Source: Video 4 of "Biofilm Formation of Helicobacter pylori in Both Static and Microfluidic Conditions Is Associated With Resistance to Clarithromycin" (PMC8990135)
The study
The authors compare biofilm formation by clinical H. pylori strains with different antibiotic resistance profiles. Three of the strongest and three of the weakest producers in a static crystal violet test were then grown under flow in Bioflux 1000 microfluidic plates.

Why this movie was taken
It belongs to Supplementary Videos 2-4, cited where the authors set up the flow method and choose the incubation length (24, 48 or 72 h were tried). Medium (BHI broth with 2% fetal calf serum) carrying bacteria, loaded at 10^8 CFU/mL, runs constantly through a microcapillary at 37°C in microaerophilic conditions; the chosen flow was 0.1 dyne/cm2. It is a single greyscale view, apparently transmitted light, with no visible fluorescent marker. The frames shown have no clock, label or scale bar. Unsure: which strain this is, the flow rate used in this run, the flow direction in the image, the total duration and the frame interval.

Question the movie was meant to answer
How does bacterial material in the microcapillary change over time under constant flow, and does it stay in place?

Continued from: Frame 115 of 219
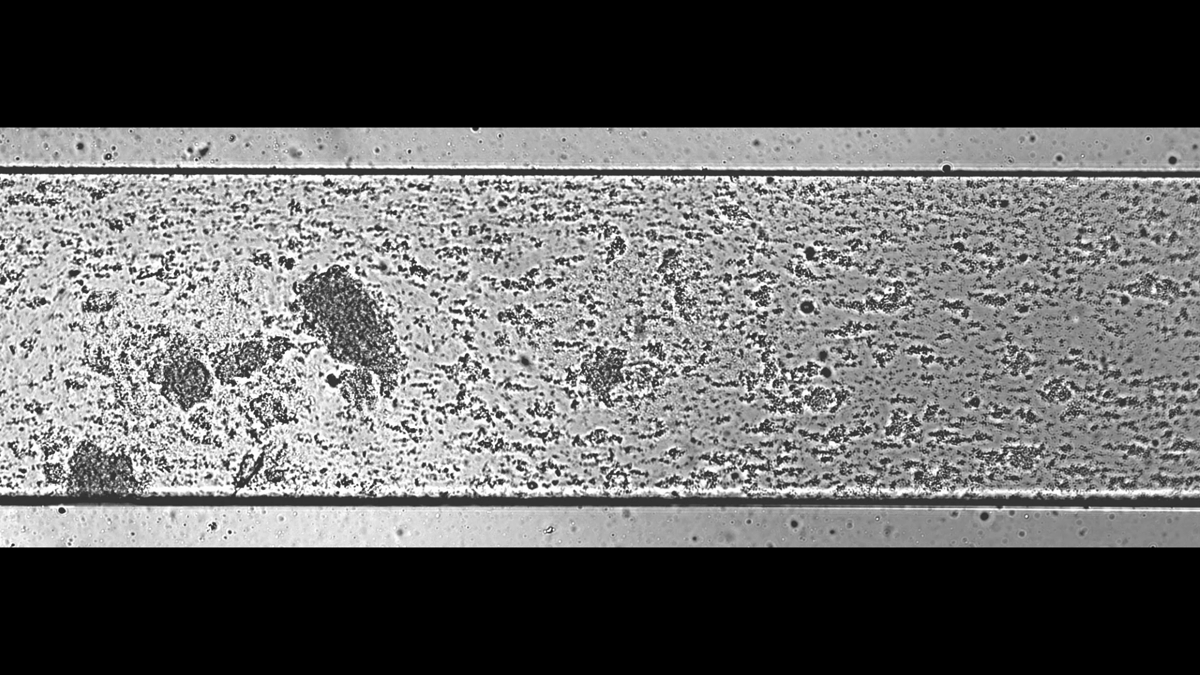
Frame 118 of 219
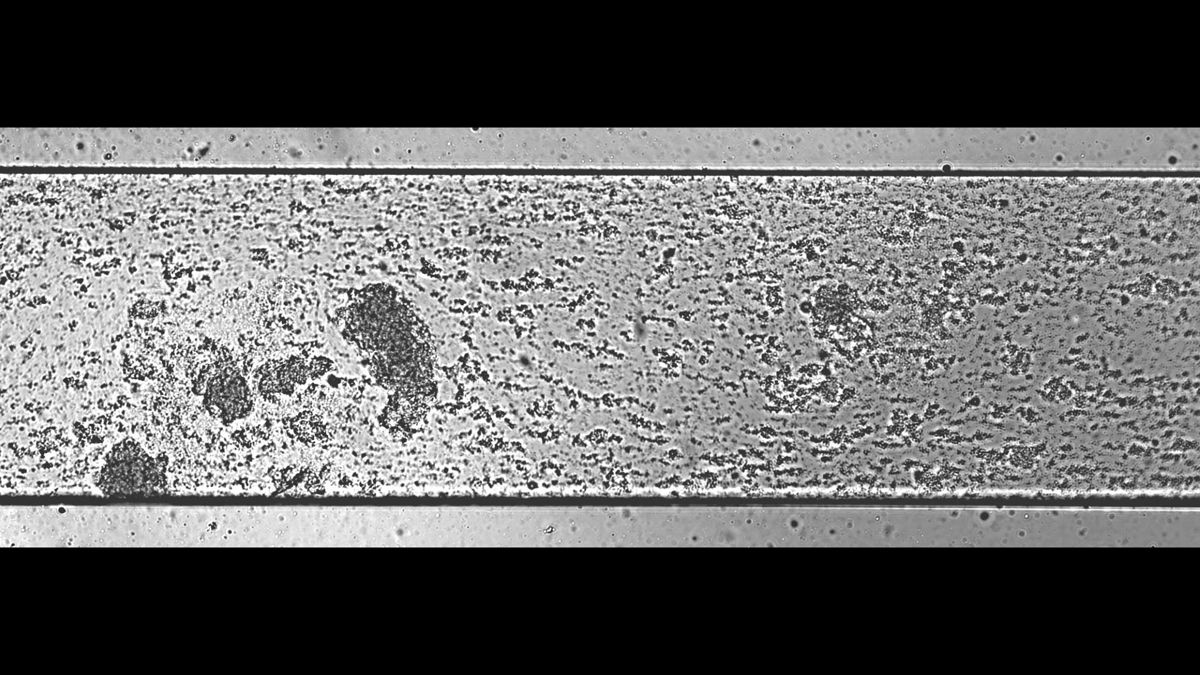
The new *H. pylori* masses are cohesive but not firmly anchored, so "lodged" in the last note was too strong. Between frames 115 and 118, the slab, the rounded mass, the elongated mass and the wall-side mass all shift downstream while remaining recognisable, each by roughly a tenth of the channel's width. The wall-side one moves slightly less, consistent with slower flow or extra grip there. Cell-to-cell bonds, probably with matrix, therefore outlast contacts with the floor, and drag makes the masses slide or roll.

The small dark body stays fixed as they pass. The granular cluster on its downstream side is displaced and probably now forms the slab's ragged lower end, while the elongated mass closes in from upstream.

The mid-channel clump has gone, and a dense clump with a loose granular fringe now sits against a stationary dark body farther downstream. It may be the same clump caught again, or a newcomer. Nearby rows are rearranged, but many others persist, so redistribution outweighs any visible growth here.

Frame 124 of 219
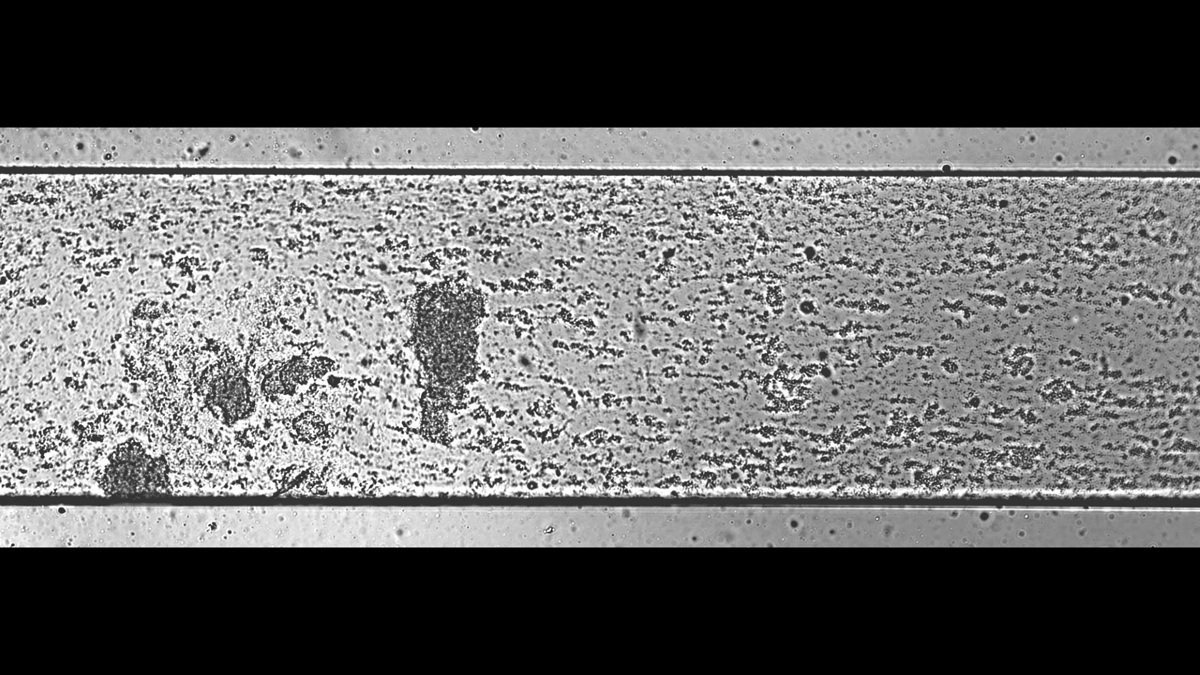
Anchoring now separates the *H. pylori* masses: the upstream ones hold while the slab continues downstream. The rounded, elongated and wall-side masses, which slid last time, stay almost in place through frame 124. They have probably re-formed floor contacts, or the drag on them has eased. The slab creeps slightly by frame 121, then advances farther by frame 124, staying in one piece. Its mid-channel end travels more than its wall-side end, so it swings across the flow; faster flow toward mid-channel or firmer grip at the other end would both do this. The floor it vacates keeps only scattered cells and small clusters, consistent with partial scraping.

Downstream, the dense clump and its loose fringe leave the stationary dark body by frame 121, so that capture was temporary. Granular material at the far end in frame 121, gone by frame 124, may be their remains passing out. Rows beside the body are now visible, and most others persist, so small anchored clusters outlast bulky ones here.

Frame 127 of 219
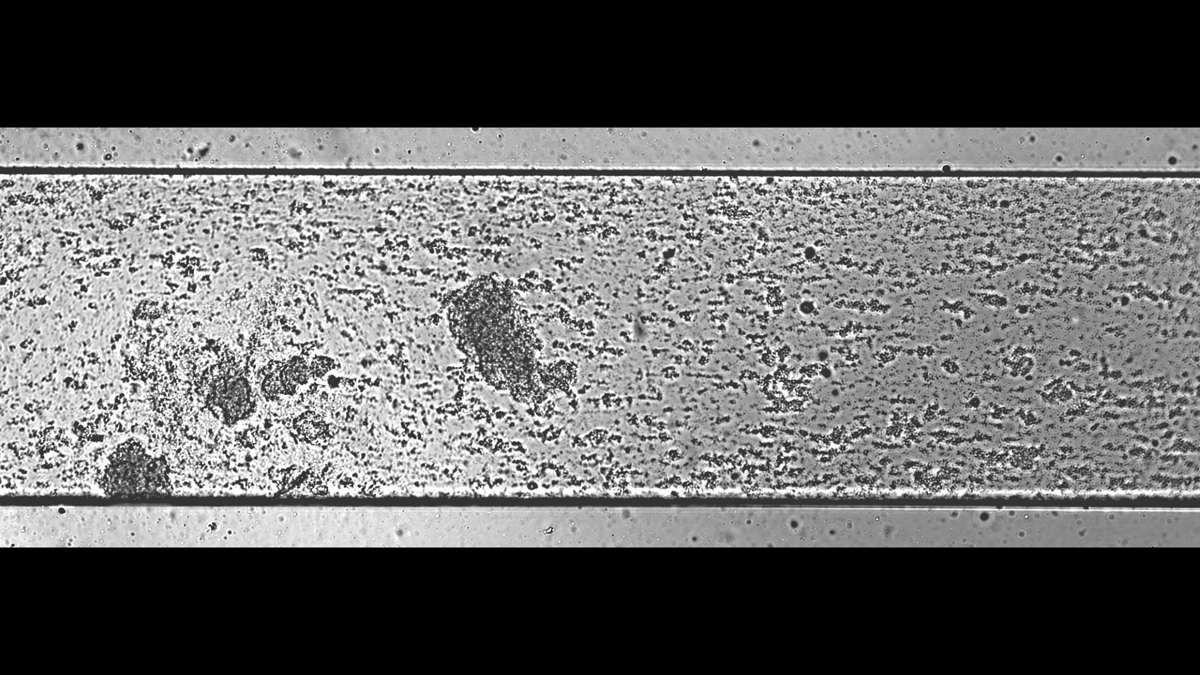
The slab pivots as one cohesive body while it advances, and this time the opposite end leads. Its narrow wall-side end, which lagged until frame 124, swings far downstream and away from the wall, while its mid-channel end advances much less, leaving the slab oblique to the flow. Faster mid-channel flow alone cannot explain this reversal, so the wall-side end was probably held by floor contacts that have now given way, while grip at the other end became the temporary pivot. The leading end carries a looser, granular lobe, either the old narrow tail bent over or clusters gathered on the way; cell-to-cell bonds, perhaps with matrix, evidently stretch and bend before they break.

Some small clusters in its path are covered or collected, but rows beside its former tail persist and scattered cells remain on the vacated floor. The upstream masses barely move, so this is local detachment rather than channel-wide removal.

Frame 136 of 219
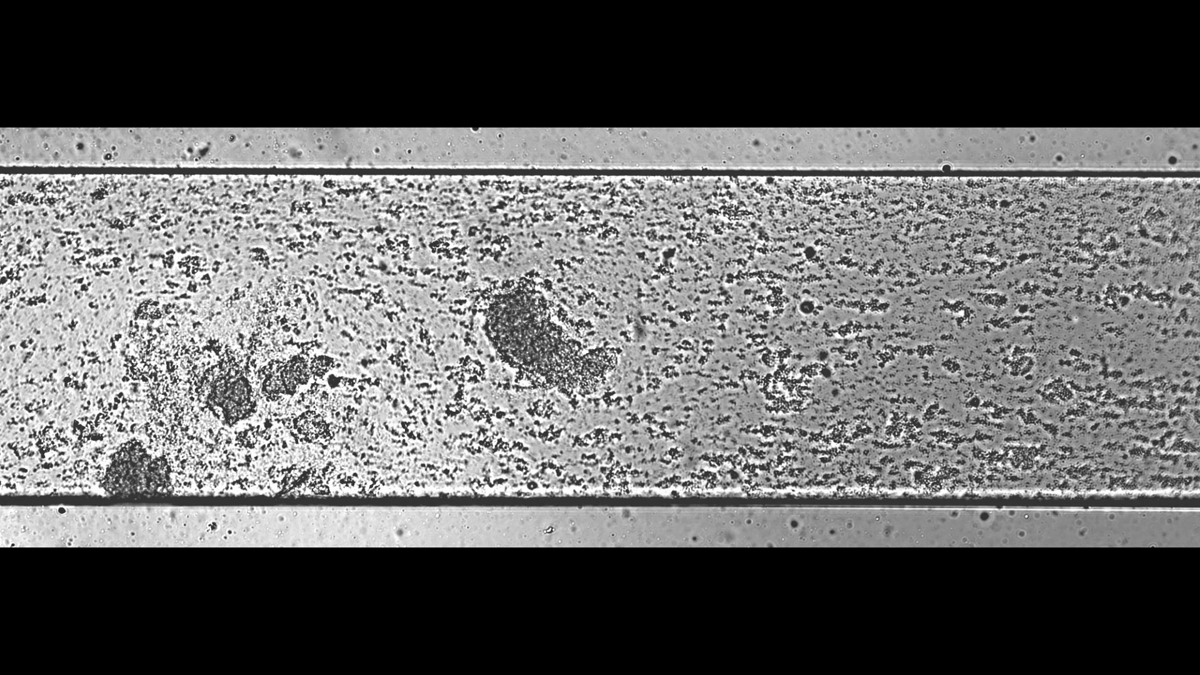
The slab is still held by yielding contacts: it creeps downstream and turns more nearly parallel to the flow, slowly through frame 133 and then farther by frame 136. Its leading lobe advances first and draws away from the nearer wall, while the upstream end stays almost in place until the last step. That supports grip at the upstream end as the temporary pivot, until it too partly gives way.

The lobe becomes broader and more continuous with the core, so the mass bends into a crescent without breaking; cells probably repack as they slide past one another. By frame 136 a gap separates the core from a ragged strip of cells at its upstream edge, and a thin row is parting from its wall-side margin. Here some cells hold the floor better than their neighbours, so cohesion is not complete.

Clusters in its wake persist, and the upstream masses and most rows barely change, so the rest of the population remains stably attached.

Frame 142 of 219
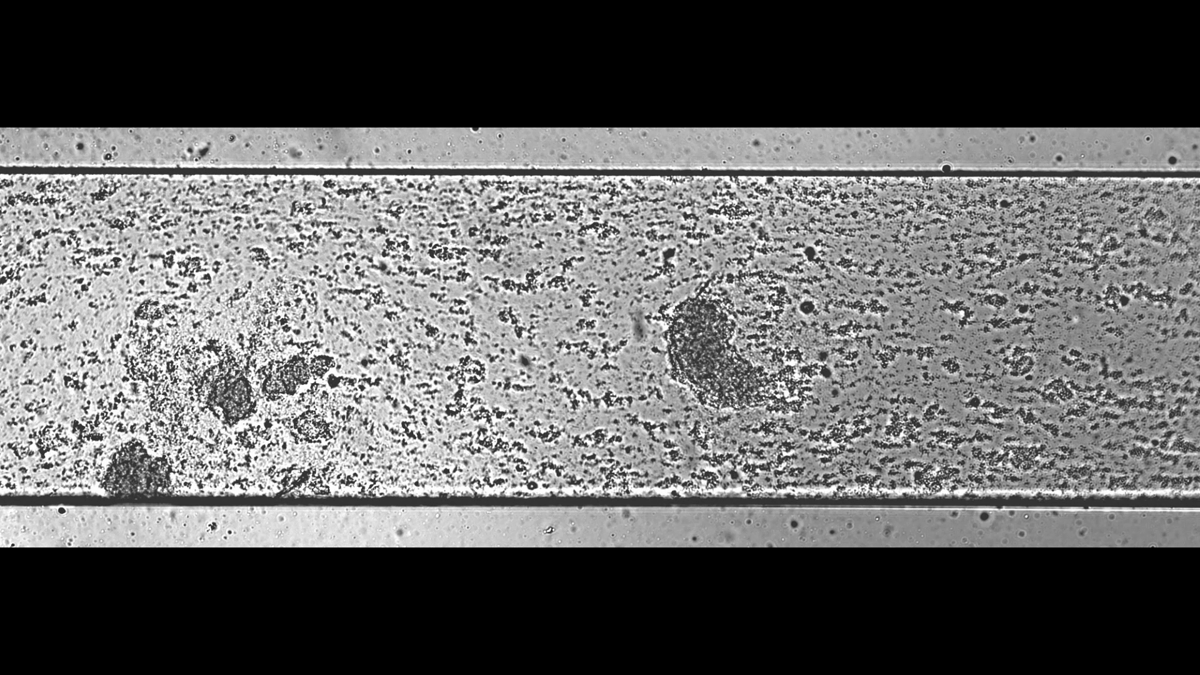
The slab is losing its hold faster than it can renew it: by frame 139 it advances about a sixth of the channel's width, more than over the whole previous interval, and by frame 142 more than twice as far again, with both ends now travelling. The upstream end that served as a pivot has therefore let go, and the mass swings back across the flow as a crescent, hollow on its downstream side. Its dense core stays intact, so cell-to-cell bonds still outlast floor contacts.

Its margins are less cohesive. A ragged strip from its mid-channel edge stays on the floor as the core departs, and clusters dot the vacated track, either peeled from its underside or survivors of its passage. Loose cells now arc from the mid-channel end around the hollow; they are probably shed cells or rows being displaced, and the fine grains ahead of it at frame 139 may be similar.

The leading lobe reaches the granular cluster beside the stationary dark bodies and probably merges with or covers it. Those bodies hold, and may slow the slab. The upstream masses barely change.

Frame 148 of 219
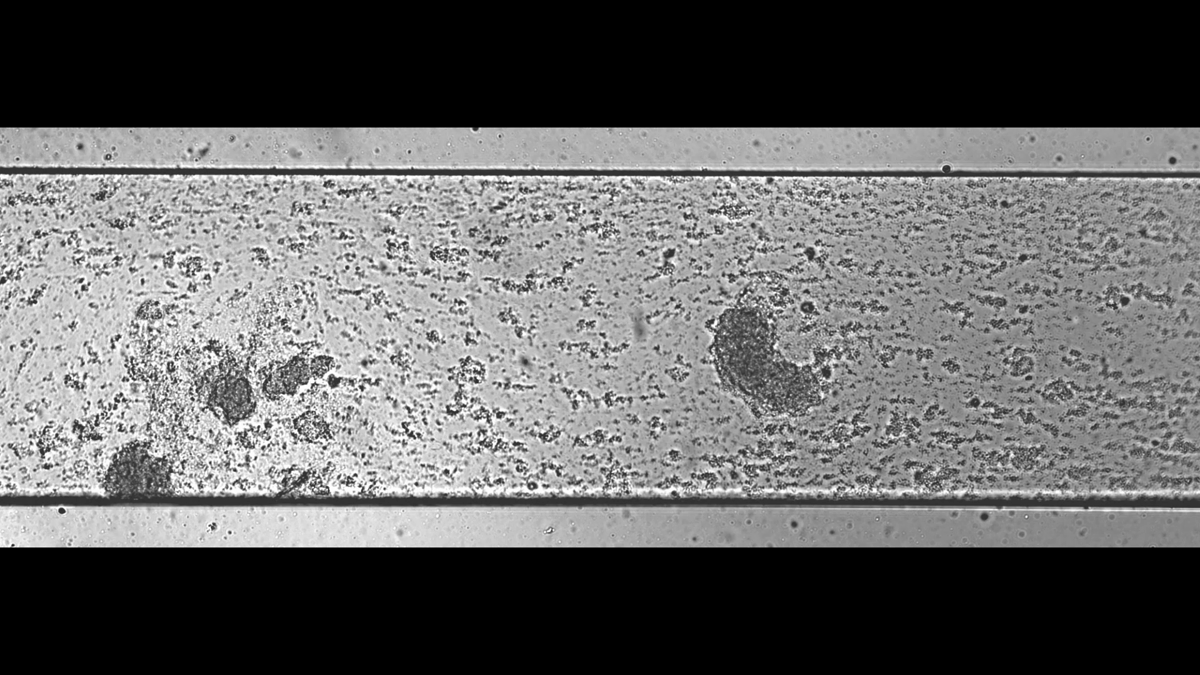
The slab is braking, probably because it has run up against an anchored obstacle. It moves clearly downstream by frame 145, then only slightly by frame 148, once its leading lobe abuts one of the stationary dark bodies. That supports the earlier suggestion that these bodies slow it, although renewed floor contacts or weaker drag would also fit. The loose cells at the lobe are drawn into a denser, smoother front, so the mass probably compacts as its trailing cells press up behind. It stays a crescent, with fine grains in its hollow and a looser cluster at its mid-channel end, and still does not break.

Far downstream, a dense two-lobed aggregate is present at frame 145 and gone by frame 148. This was a brief stop or a passage, more likely an arriving clump than local growth.

The upstream masses hold. Rows look fainter at frame 148, but the dark bodies blur too, so softer focus rather than detachment is the likely cause.

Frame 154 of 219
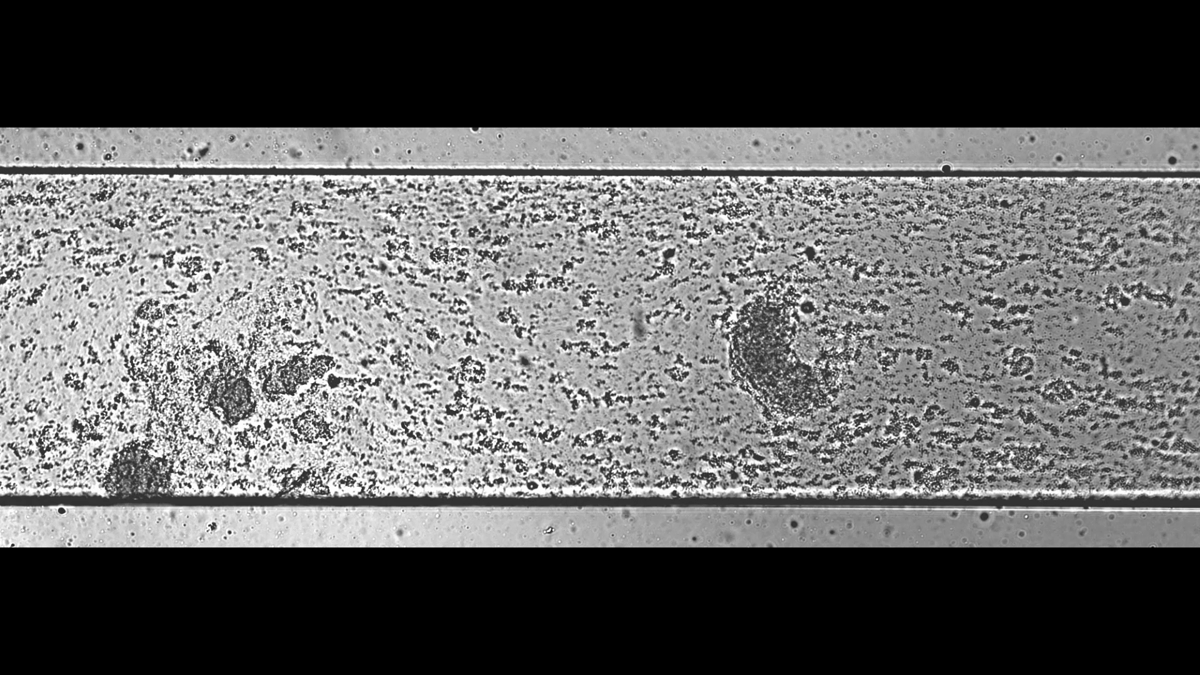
The slab pauses, then moves on past the obstacle, so the dark body at its leading lobe was only a temporary brake. The mass barely shifts through frame 151, then the whole crescent advances a short way by frame 154. The dark body is no longer visible where the lobe now lies; it was probably covered, gathered up or dislodged. The ringed body near the mid-channel end still holds, with loose cells now crowding beside it, and may become the next brake. Cell-to-cell bonds again outlast floor contacts, although strips of cells along the upstream edge remain only loosely joined to the core.

Small clusters keep attaching elsewhere: a new one appears by frame 151 just downstream of an existing cluster and stays. The rows regain their contrast in the same places, supporting softer focus rather than detachment at frame 148. The slab's coarser texture may also reflect focus, so it does not show loosening. The upstream masses hold.

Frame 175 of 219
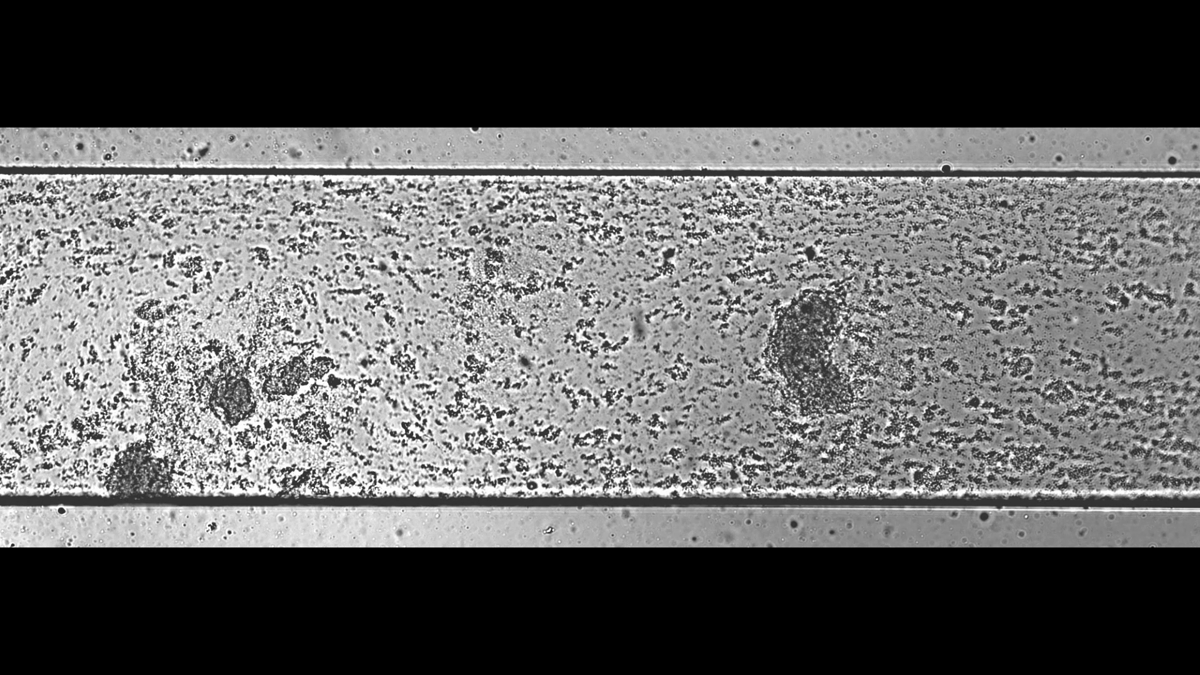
The slab slows to a creep as it rides over anchored bodies instead of pushing them away. It advances most through frame 161, then only a little at each step to frame 175. The dark body hidden at frame 154 is visible again by frame 157 in exactly the same place, beside its partner at the hollow's edge, so it had been covered rather than dislodged. Both stay put until the slab covers them by about frame 166. The ringed body is engulfed by the mid-channel end at frame 157, but a dark spot shows through the mass at its place from frame 160, so it was overrun while still attached.

The upstream edge travels farther than the leading lobe, and the crescent fills in to a bean shape. Its cells are probably repacking against these anchors without breaking their bonds, though weaker drag would also slow it.

Between this slab and the upstream masses, a loose granular patch and small clusters gather near mid-channel where a row has become disrupted; capture and rearrangement could both contribute. The upstream masses hold.

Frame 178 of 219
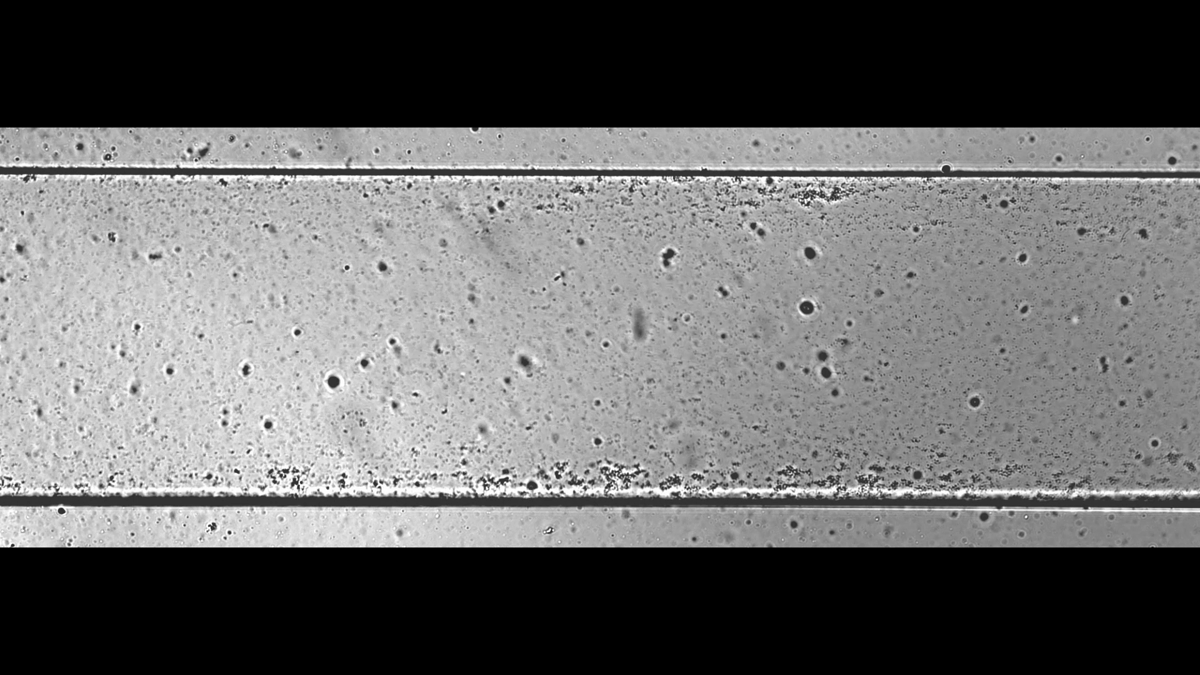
The *H. pylori* biofilm has been stripped from nearly the whole channel. Between two successive images the slab, the upstream masses and almost all rows are gone, leaving only low, ragged clusters along both side walls and fine specks across the floor. Dark material falls from about a quarter of the mid-channel area to 6-7%, close to the starting level. The rows that earlier notes called stably attached were therefore stable only under the drag they had met so far.

The abrupt, channel-wide loss suggests a flow surge, a passing air bubble, or a large raft of upstream biofilm sweeping the floor as the slab did on a smaller scale; none is visible, and a recording gap could hide a slower release. Active dispersal is less likely, because survival follows position: drag is weaker in the corners beside the walls. Even so, the bulky wall-side mass is lost, probably because it protruded into faster flow.

The ringed body and other dark bodies reappear where the slab lay, supporting that it overran them rather than dislodging them. The remaining specks may be tightly held single cells or new arrivals, either of which could reseed the floor.

